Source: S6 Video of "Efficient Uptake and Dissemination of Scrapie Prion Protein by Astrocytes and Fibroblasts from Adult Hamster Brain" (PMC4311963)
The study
The authors culture brain cells from adult Syrian golden hamsters, add fluorescently labelled scrapie prion protein (PrPres) purified from brains of hamsters infected with the 263K strain, and follow neurons and non-neuronal cells by confocal microscopy over several days.

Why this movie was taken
It is part of a set of experiments using organelle markers alongside the prion protein. It shows a living neuron in a neuron-enriched culture given 25 ng of sonicated PrPres tagged with Alexa Fluor 647 for 5 days, then 1 µM LysoTracker Red, a dye that accumulates in acidic organelles, for 40 min before rinsing and live confocal imaging. PrPres is magenta and LysoTracker appears to be shown in green (colours inferred from the paper's other figures); overlap looks white. Single panel. White arrowheads are placed along a neuritic projection, yellow arrowheads by the cell body. The printed clock runs from 0 to about 40 s over 100 frames, about 0.4 s apart. Scale bar 5 µm.

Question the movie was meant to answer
How does the prion label relate to the acidic-organelle label in a neuron, and what, if anything, do the labelled objects do over time in the cell body and projections?

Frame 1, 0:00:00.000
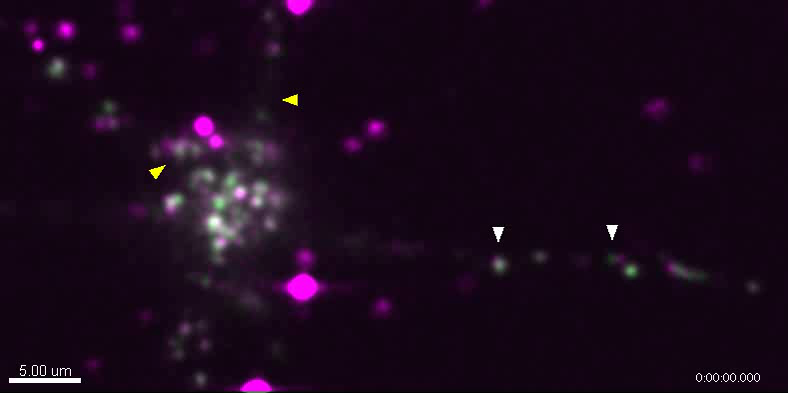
This adult hamster neuron has had five days to internalise scrapie prion protein, and much of what it holds now sits in acidic organelles. Neurons normally send endocytosed cargo through endosomes to lysosomes, where proton pumps keep the lumen acidic and hydrolases digest it; LysoTracker, a weak base, becomes protonated and trapped there. PrPres resists proteolysis, so it can persist in these compartments, although the Alexa 647 tag reports the dye's location, not whether the protein is intact or infectious.

In the cell body, tens of vesicles crowd into a cluster about 9 µm across, probably the perinuclear lysosome pool. Many carry both labels in varying proportions, and a few are mostly LysoTracker, so prion loading is uneven. A thin neurite, traced by sparse vesicles for some 30 µm, also contains double-labelled organelles. One, about 3 µm long, could be a tubular lysosome, neighbouring vesicles, or a vesicle smeared by movement. The brightest PrPres objects lack evident LysoTracker and many lie away from the cell body; they are probably aggregates on the dish or cell surfaces.

In other neurons, kinesin and dynein carry endolysosomes along microtubules. The coming seconds will test whether these prion-loaded organelles travel too; one frame cannot show motion.

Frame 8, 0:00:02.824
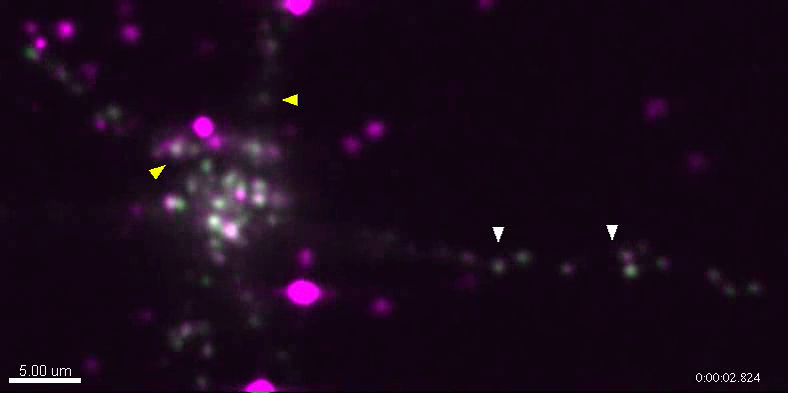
The neuron is now visibly hauling acidic, prion-loaded organelles along its neurite, by individual runs rather than bulk flow. A weakly double-labelled vesicle at the outer white arrowhead runs about 3 µm toward the cell body at up to roughly 1.5 µm/s, then slows. Another covers about 1.6 µm and stalls, and a third pulls out of the signal at the inner arrowhead and runs over 2 µm inward. The organelle it leaves there and the LysoTracker-rich one beside the outer arrowhead stay put, probably tethered or paused.

The most distal organelle moves out nearly 2 µm, then turns back. Such speeds and reversals fit opposing microtubule motors, dynein and kinesin, although no motor is labelled here. Whichever way an organelle runs, its PrPres signal trails its LysoTracker signal slightly, which suggests the channels are recorded in turn rather than that cargo sits at one end.

The 3 µm object separates into discrete vesicles, some heading inward, so it was probably neighbouring organelles or a tubule that divided. In another process, a double-labelled patch similarly spreads in both directions.

Somatic vesicles mostly jostle locally. The large PrPres-only objects make no directed runs, supporting the view that they are outside the transport system.

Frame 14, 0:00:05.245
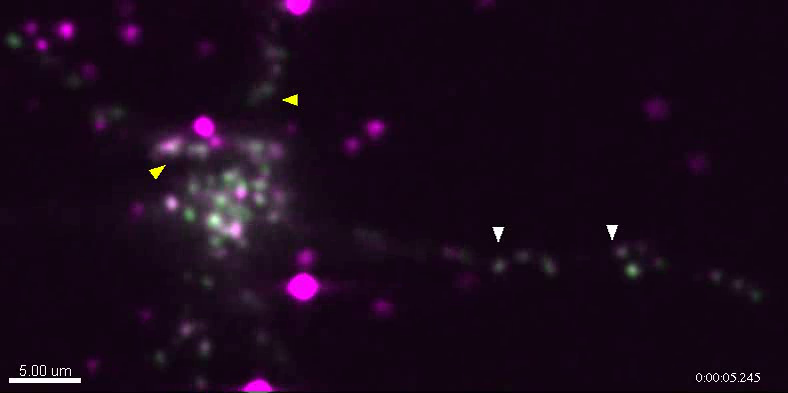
Traffic in the neurite now runs both ways on the same short stretch. A prion-containing vesicle between the white arrowheads creeps about 1.2 µm toward the cell body at roughly 0.5 µm/s, while a LysoTracker-rich vesicle separates from the organelle ahead of it and moves outward. They end side by side; this could be passing, docking or the start of fusion, which would mix prion cargo with lysosomal contents, but the label cannot yet distinguish these. Near the distal end, two acidic organelles similarly meet and part.

Elsewhere, acidic vesicles move outward about 1.5 µm along the process near the left yellow arrowhead and in the patch below the soma, so inward transport does not dominate everywhere.

The soma is more active than I suggested: one vesicle travels about 1 µm to join the upper row, and a LysoTracker-rich vesicle draws away from a prion-rich neighbour. At least that mixed signal therefore came from two adjacent organelles. The organelle at the inner white arrowhead remains parked.

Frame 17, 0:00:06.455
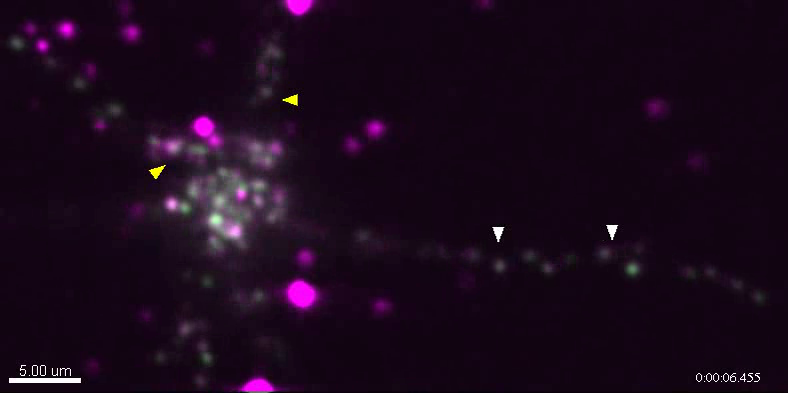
The neuron keeps running individual prion-bearing and acidic organelles both ways on the same stretch of neurite. At the outer white arrowhead, a double-labelled vesicle leaves the cluster and speeds up toward the cell body, covering about 1.2 µm, while a faint vesicle from the same cluster runs roughly 2 µm outward toward the distal organelles. Their LysoTracker-rich neighbour and the organelle at the inner arrowhead stay put, so movement is controlled organelle by organelle, probably through motor recruitment or tethering.

Between the arrowheads, an acidic vesicle emerges from the side-by-side pair and moves about 1.5 µm outward, which favours passing or brief contact over fusion.

In the soma, a LysoTracker-rich vesicle moves about 0.5 µm toward a prion-rich one, perhaps bringing them into contact, but they stay distinct.

The large PrPres-only object below the soma shifts once by about 0.5 µm while its neighbour stays still. Rather than stage drift, this suggests a loosely attached aggregate, so it is not rigidly fixed to the dish.

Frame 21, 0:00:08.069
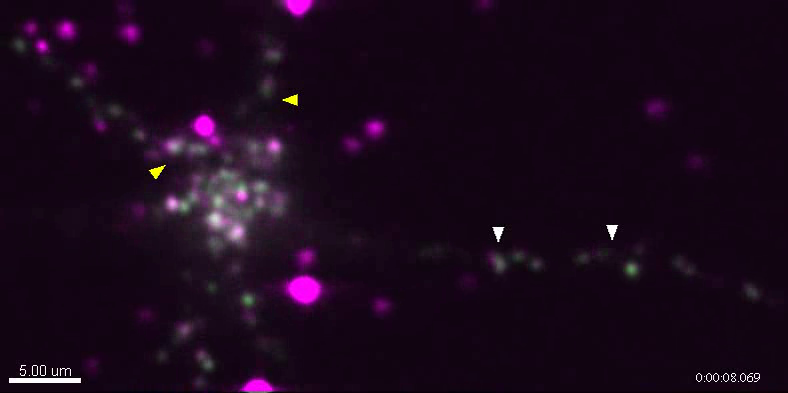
The neuron's opposing traffic now shows organelles passing one another. Between the white arrowheads, an acidic vesicle runs about 2 µm outward while a double-labelled one leaves the outer cluster and travels about 1.5 µm toward the cell body. They merge into one spot, then separate with both directions apparently continued, which favours passing, perhaps on separate microtubules, over fusion.

Closer to the soma, a weakly prion-positive vesicle that turned outward at about 5 s moves about 1.4 µm farther at roughly 0.9 µm/s and reaches the parked organelle at the inner arrowhead. The pair just beyond drifts inward less than 1 µm. Two distal organelles converge; contact or fusion remains unresolved.

Below the soma, a strongly LysoTracker-positive organelle appears within a single frame at about 7 s, and a weak prion-rich spot then moves away from beside it along the process. Both labels brighten at the appearance, so it probably rose into the focal plane; sudden acidification alone would not raise PrPres signal.

The soma also supplies this traffic: after a brief pause, a mainly acidic vesicle leaves the upper row and enters the left process, moving about 1 µm. The large PrPres-only object shifts and partly returns, consistent with a loosely tethered aggregate rather than transported cargo.

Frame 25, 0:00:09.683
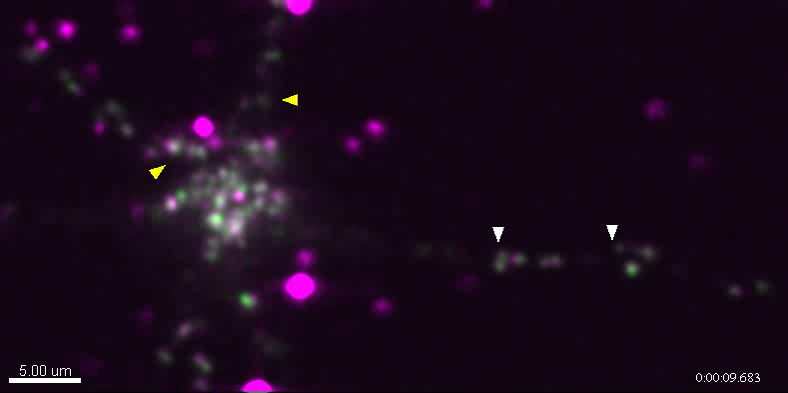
The neuron now moves prion-bearing cargo past an organelle that stays parked. At the inner white arrowhead, the outward-moving vesicle overlaps the parked organelle for under a second, then continues about 1 µm beyond it, while an acidic vesicle coming the other way appears to halt beside the parked one. Movement and arrest therefore coexist within the same micrometre of neurite.

Near the distal end, the two organelles that had converged come apart: a double-labelled one moves about 1.2 µm toward the soma and a LysoTracker-rich one about 0.7 µm outward. Their differing labels argue against complete content mixing; brief contact or passing is likelier.

Two double-labelled organelles run inward at the same time. One covers about 2.5 µm at roughly 1.5 µm/s and slows beside the parked LysoTracker-rich organelle near the outer arrowhead. The other travels about 1.7 µm, slowing as it nears an outward-creeping vesicle. Dynein could drive such runs, with crowding or opposing motors slowing them.

The vesicle that entered the left process continues outward about 0.9 µm, while one in the upper process moves about 1 µm toward the soma. Below the soma, a prion-bearing spot comes up against the bright acidic organelle.

In the soma, the balance of the two labels in a bright acidic vesicle flickers from frame to frame, too fast to report a lasting change of content.

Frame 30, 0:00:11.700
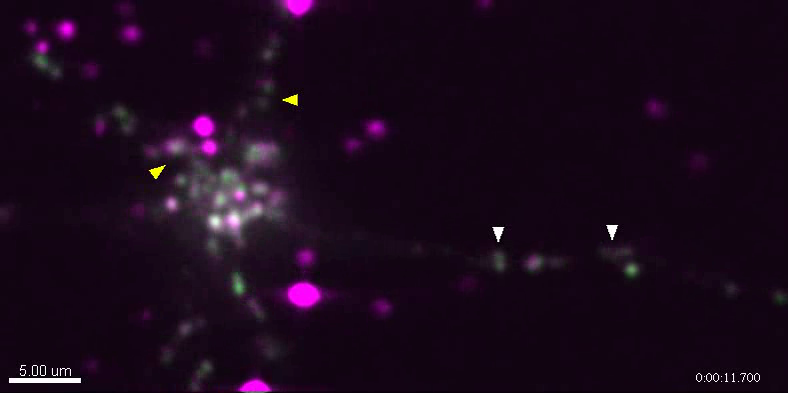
Below the soma, the neuron pulls apart what looked like one acidic organelle. It lengthens over about a second, then resolves into a LysoTracker-rich part that moves about 1.4 µm toward the cell body and a weaker, more prion-rich part that reaches away from it, leaving them about 2 µm apart. Opposing motors could be dividing a tubule, but the unequal labels, and the prion-bearing spot that came alongside about two seconds earlier, make touching organelles likelier.

In the upper process, a vesicle leaves its neighbour and runs nearly 2 µm toward the soma, at up to about 1.5 µm/s. Cargo also moves outward: a vesicle in the left process travels about 1.5 µm to join others lying beside a bright, so far motionless PrPres-only spot, and the most distal acidic organelle continues outward about 1.4 µm. Between the white arrowheads, two prion-bearing organelles travelling in opposite directions converge and now overlap, outcome unresolved.

The label balance of the bright somatic vesicle keeps flickering between frames, which fits overlap with moving neighbours or noise better than content mixing.

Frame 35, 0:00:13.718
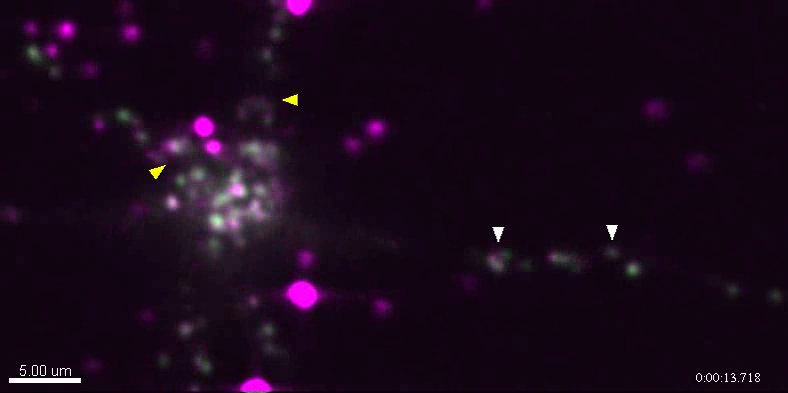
The neuron resolves the pending encounter between the white arrowheads: the overlapping prion-bearing organelles part, one running over 2 µm toward the soma at roughly 1.5 µm/s, the other moving about 1.4 µm outward. Each goes on in the direction it arrived, so passing or brief contact is likelier than lasting fusion. The inward runner reaches the parked organelle at the inner arrowhead, already double-labelled, and their signals overlap; docking or fusion could still follow.

In the outer left process, a bright PrPres-only spot that had stayed put since the start sets off, moving about 0.7 µm toward the soma as the acidic vesicle beside it moves outward. A bright PrPres-only object is therefore not always idle.

Below the soma, the prion-rich remnant of the divided signal itself splits: a LysoTracker-rich vesicle moves about 1 µm outward while its prion-rich companion stays. This supports separate touching organelles. Their former partner nears the soma, fading until lost, probably by leaving the focal plane, though falling acidity is possible.

Nearer the soma in the left process, a vesicle travels about 1.3 µm inward, against the earlier outward traffic. Near the right yellow arrowhead, a weakly labelled arc about 2 µm across appears, perhaps a curved tubule or vesicles on a curved track.

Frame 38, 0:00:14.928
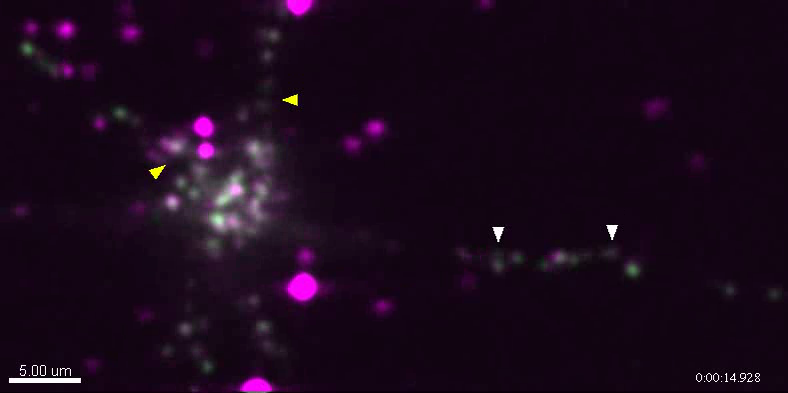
The neuron again separates organelles that briefly shared one signal. At the inner white arrowhead, a prion-bearing vesicle leaves the parked organelle and covers about 2.4 µm toward the soma, fastest at first, while the parked one stays behind. Passing or brief docking therefore fits better than fusion. A LysoTracker-rich vesicle simultaneously moves outward about 1.5 µm and joins the next cluster.

In the left process, the inward-moving vesicle reaches the double-labelled patch at the soma edge, completing one delivery. The arc near the right yellow arrowhead gives way within about a second to separate weak spots, favouring vesicles on a curved path over one tubule, although loss of focus is possible.

Farther out, the bright PrPres spot with little LysoTracker, motionless for the first 12 s, now travels nearly 2 µm toward the soma along the edge of the line of acidic organelles. It is as bright as several of the PrPres-only objects that looked inert, so brightness without acidity does not by itself mean that a particle lies outside the transport system. It could be in a weakly acidic endosome, or on the surface and coupled to transport. The largest object still only shifts by about 0.5 µm.

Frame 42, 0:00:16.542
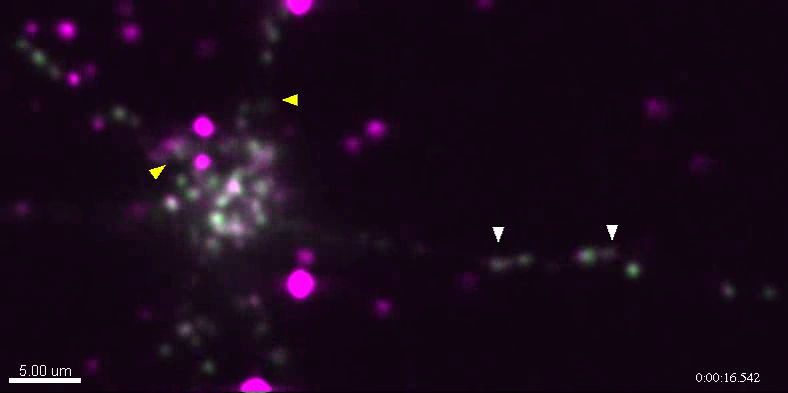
The neuron may be moving prion label that lacks LysoTracker as well as its acidic organelles. The smaller bright PrPres-only object at the soma edge moves about 0.8 µm toward the vesicle cluster, speeding up, while its neighbour stays put. It could be a non-acidic endosome, or an aggregate on the surface pulled by the membrane. In the outer left process, the prion-rich spot moves another 0.8 µm toward the soma along the acidic organelles and then stalls, about 3 µm from where it started; a LysoTracker-rich vesicle behind it covers about 1 µm the same way.

Between the white arrowheads, the mixed cluster comes apart: one part joins the vesicle nearer the soma, and the other, carrying both labels, runs outward about 1.8 µm toward the outer arrowhead, leaving a gap behind it. The vesicle that left the inner arrowhead continues inward almost 3 µm at roughly 1.8 µm/s, fast enough for dynein. The LysoTracker-rich organelle beside the outer arrowhead remains parked.

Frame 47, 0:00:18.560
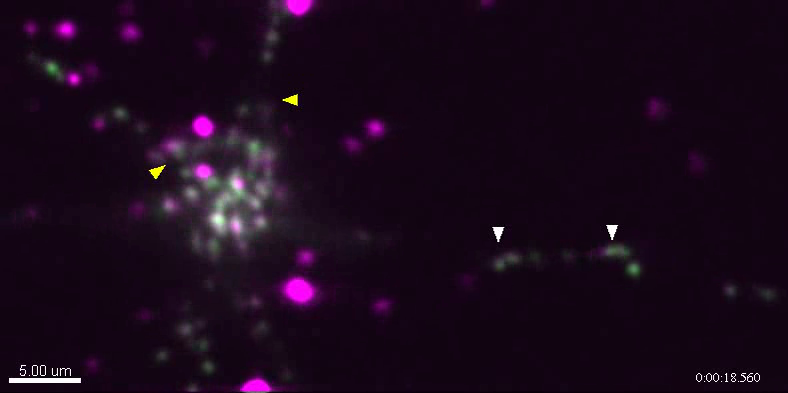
The neuron is still moving prion-bearing and acidic organelles one by one or in close company. Just short of the outer white arrowhead, a double-labelled group sets off slowly and then moves about 2 µm outward with its LysoTracker-rich part leading and a prion-rich part following roughly 0.9 µm behind, while a faint vesicle drops out toward the soma. The spacing is larger than the slight lag of PrPres seen in other moving organelles, so two organelles, touching or on the same track, probably travel together; an elongated one is possible. Near the inner arrowhead, one acidic signal divides: part moves less than 1 µm inward to the parked organelle, and part slightly outward.

The inward runner near the soma cannot be followed further; it may have left focus.

The prion-rich object lacking LysoTracker creeps another 0.7 µm or less into the somatic cluster, making directed movement more convincing. Endosomal transport or membrane pulling could explain it. The largest one below the soma again jumps just 0.5 µm, as a tethered aggregate might.

In the outer left process, an acidic vesicle travels about 1 µm toward the soma, closing on the stalled prion-rich spot.

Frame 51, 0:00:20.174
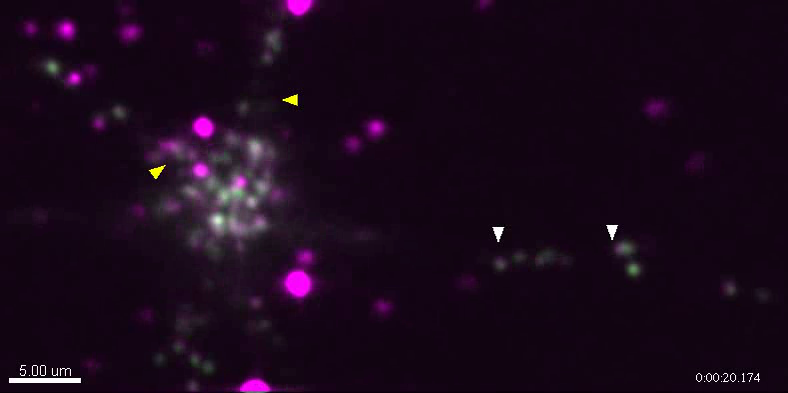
The neuron continues two-way hauling, and it empties a stretch of neurite just inside the outer white arrowhead. A weakly double-labelled vesicle there moves about 1.7 µm toward the soma at roughly 1 µm/s, and a fainter one emerging from the outer cluster appears to follow, faster at first. They end up near an acidic vesicle that advances outward from the inner arrowhead, then partly retreats. Dynein runs followed by slowing in traffic would fit. The parked organelles at both arrowheads hold position.

Below the soma, two acidic vesicles seem to shift more than 1 µm outward, one abruptly, although their similarity makes the matching uncertain.

In the soma, a double-labelled spot resolves into a prion-rich part and a LysoTracker-rich part, again suggesting touching organelles. The prion-rich object that was creeping inward has nearly stopped beside the cluster. The largest PrPres-only object below the soma jumps 0.5 µm and changes from oval to round, as a loosely tethered aggregate rocking or turning might, though movement during scanning could distort its outline.

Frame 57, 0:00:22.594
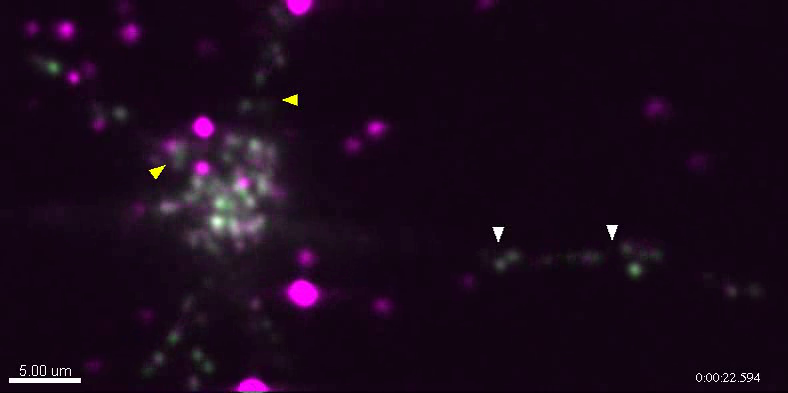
The neuron is emptying its neurite clusters in both directions again. At the outer white arrowhead, a faint acidic vesicle leaves and runs about 1.7 µm toward the soma at roughly 1 µm/s, while a weak part of the same cluster moves outward about 1.5 µm. Their LysoTracker-rich neighbour never moves, so motors or tethers seem to act on individual organelles. Between the arrowheads, the mixed group also comes apart: an acidic vesicle moves outward over 2 µm and meets the inward runner, leaving faint prion-rich signal behind. The two now overlap, outcome unresolved.

In the upper process, a cluster spreads, sending one vesicle about 2 µm toward the soma and another over 1 µm outward. Below the soma, an acidic vesicle travels about 1.3 µm outward, now aligned with others as if on a shared track.

The largest PrPres-only object slips about 0.7 µm away from the soma, mostly in one late jump. Its outline alternates between round and oval, but not in step with how fast it moves, so an aggregate rocking on a loose attachment fits better than distortion during scanning.

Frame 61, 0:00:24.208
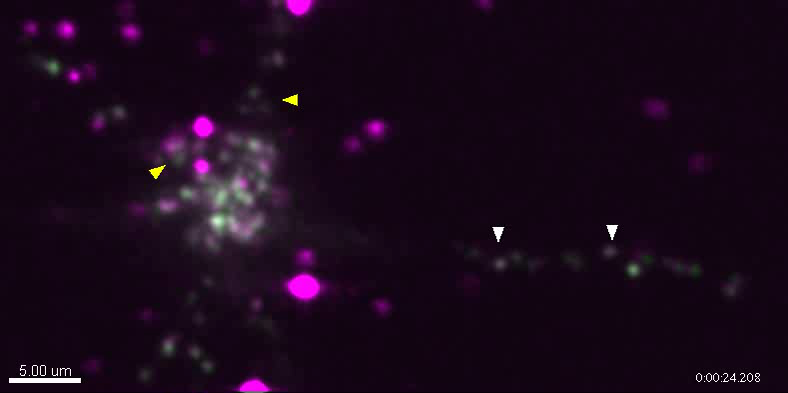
The neuron sends neighbouring organelles from one cluster in opposite directions again. At the outer white arrowhead, a weakly double-labelled vesicle moves steadily about 1.1 µm toward the soma, while an acidic vesicle runs about 2.5 µm outward, slowing in the second half, with fainter prion-bearing signal behind it. The LysoTracker-rich organelle between them stays parked, so motor activity or tethering still appears to be set organelle by organelle.

Elsewhere organelles converge. The outer member of the distal pair moves inward over 1 µm and overlaps its partner, and below the soma a vesicle travels about 1 µm inward and merges with another into one double-labelled spot. Earlier mergers usually came apart, so overlap or brief docking is likelier than fusion, but both are unresolved. In the upper process, a vesicle moves about 1 µm toward the soma, then stalls.

The largest PrPres-only object jumps back about 0.5 µm, then stays nearly still, as a tethered aggregate would.

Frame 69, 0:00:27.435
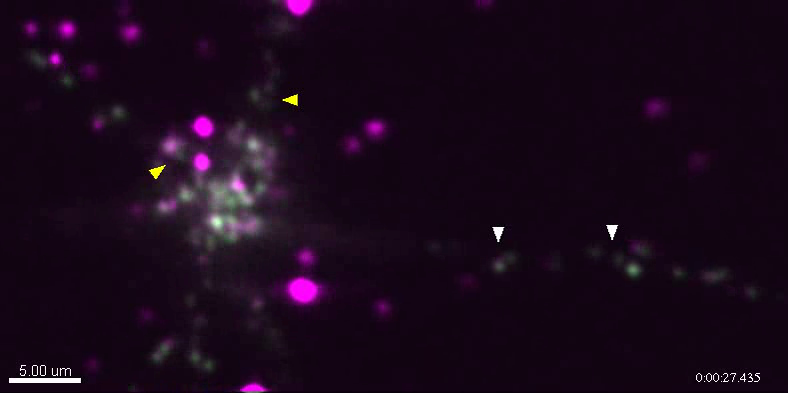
The neuron now sends the small prion-rich spot in the outer left process back outward. After about 10 s at rest, it moves about 1.7 µm away from the soma, reaching roughly 1.2 µm/s, while an acidic vesicle travels about 1.4 µm toward the soma, past it. Having now moved both ways along the same line, it looks more like intracellular cargo in a weakly acidic or non-acidic endosome than a surface aggregate. The two exchange positions but keep distinct labels, so this meeting shows no sign of mixing.

At the outer white arrowhead, a double-labelled vesicle that had been moving inward turns around within a frame or two and runs nearly 3 µm outward at about 1.2 µm/s. So quick a reversal suggests that it carries motors of both directions, or switches tracks. The parked organelles at both arrowheads remain.

Both unresolved overlaps also come apart: the distal pair separates, one organelle moving about 1.4 µm outward, and the double-labelled spot below the soma stretches into two. Brief contact again fits better than lasting fusion. On the soma side of the inner arrowhead, a faint vesicle runs about 2.7 µm inward before stalling.

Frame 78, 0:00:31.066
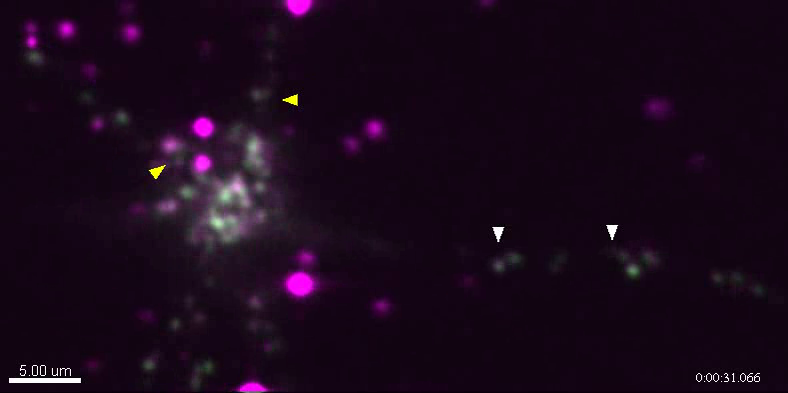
The neuron makes one of its fastest hauls toward the soma: a double-labelled organelle from the group beyond the outer arrowhead dashes more than 3 µm inward, briefly above 2 µm/s, and overlaps the organelle that had just reversed. The combined spot comes apart again within about a second. Its speed fits dynein, and the separation fits passing or brief docking.

An acidic vesicle meanwhile runs about 2 µm outward to the next pair, passing the inward one, while the most distal organelle leaves the field at about 1.4 µm/s. Another member later moves outward from the group.

In the outer left process, the small prion-rich spot pauses for over a second, then runs about 1.5 µm outward at roughly 1 µm/s, passing an acidic organelle that hardly moves; behind it, another acidic vesicle travels over 1 µm toward the soma. Repeated pause-and-run movement strengthens the case for a weakly acidic or non-acidic endosome, although a surface aggregate coupled to transport is not excluded.

Between the arrowheads, a faint vesicle moves roughly 2 µm inward to a neighbour. The one stalled nearer the soma apparently reverses outward before fading close to the inner arrowhead. Both parked organelles remain, and the large PrPres-only object merely jumps about 0.5 µm.

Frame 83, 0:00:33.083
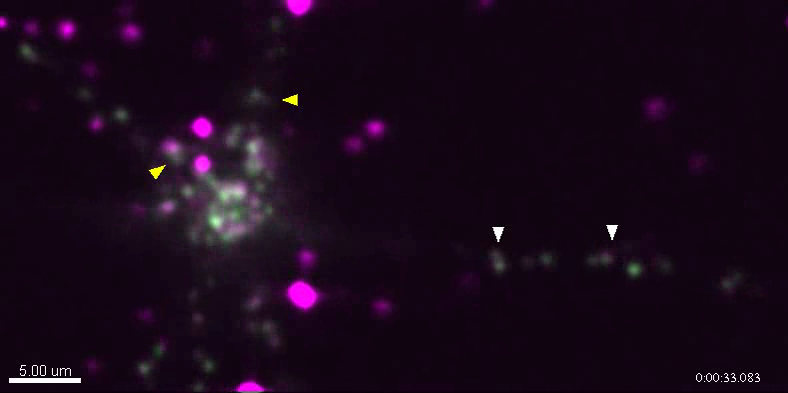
The neuron carries the small prion-rich spot in the outer left process to the field edge, about 2.5 µm farther outward at roughly 1.2 µm/s with no clear pause. This speed and persistence fit a microtubule motor: kinesin if the process is an axon, kinesin or dynein if it is a dendrite, where microtubules run both ways and dynein supports late-endosome transport in both directions [PMC10035078]. The spot still lacks evident LysoTracker, so a weakly acidic or non-acidic endosome remains likeliest.

Below the soma, an acidic vesicle that had been almost still accelerates and runs about 2 µm outward. At the outer arrowhead, two prion-bearing vesicles move roughly 2 to 2.5 µm toward the soma while a third drifts outward; the LysoTracker-rich organelle stays parked between them. Farther out, one organelle leaves the field at about 1.5 µm/s, and the pair it left behind draws together, outcome unresolved.

A faint acidic strand seems to link the somatic cluster with the prion-rich object that crept toward it. This could be a tubule or aligned vesicles.

The largest PrPres-only object jerks back and forth, ending about 0.8 µm farther from the soma, unlike the smooth run in the left process.

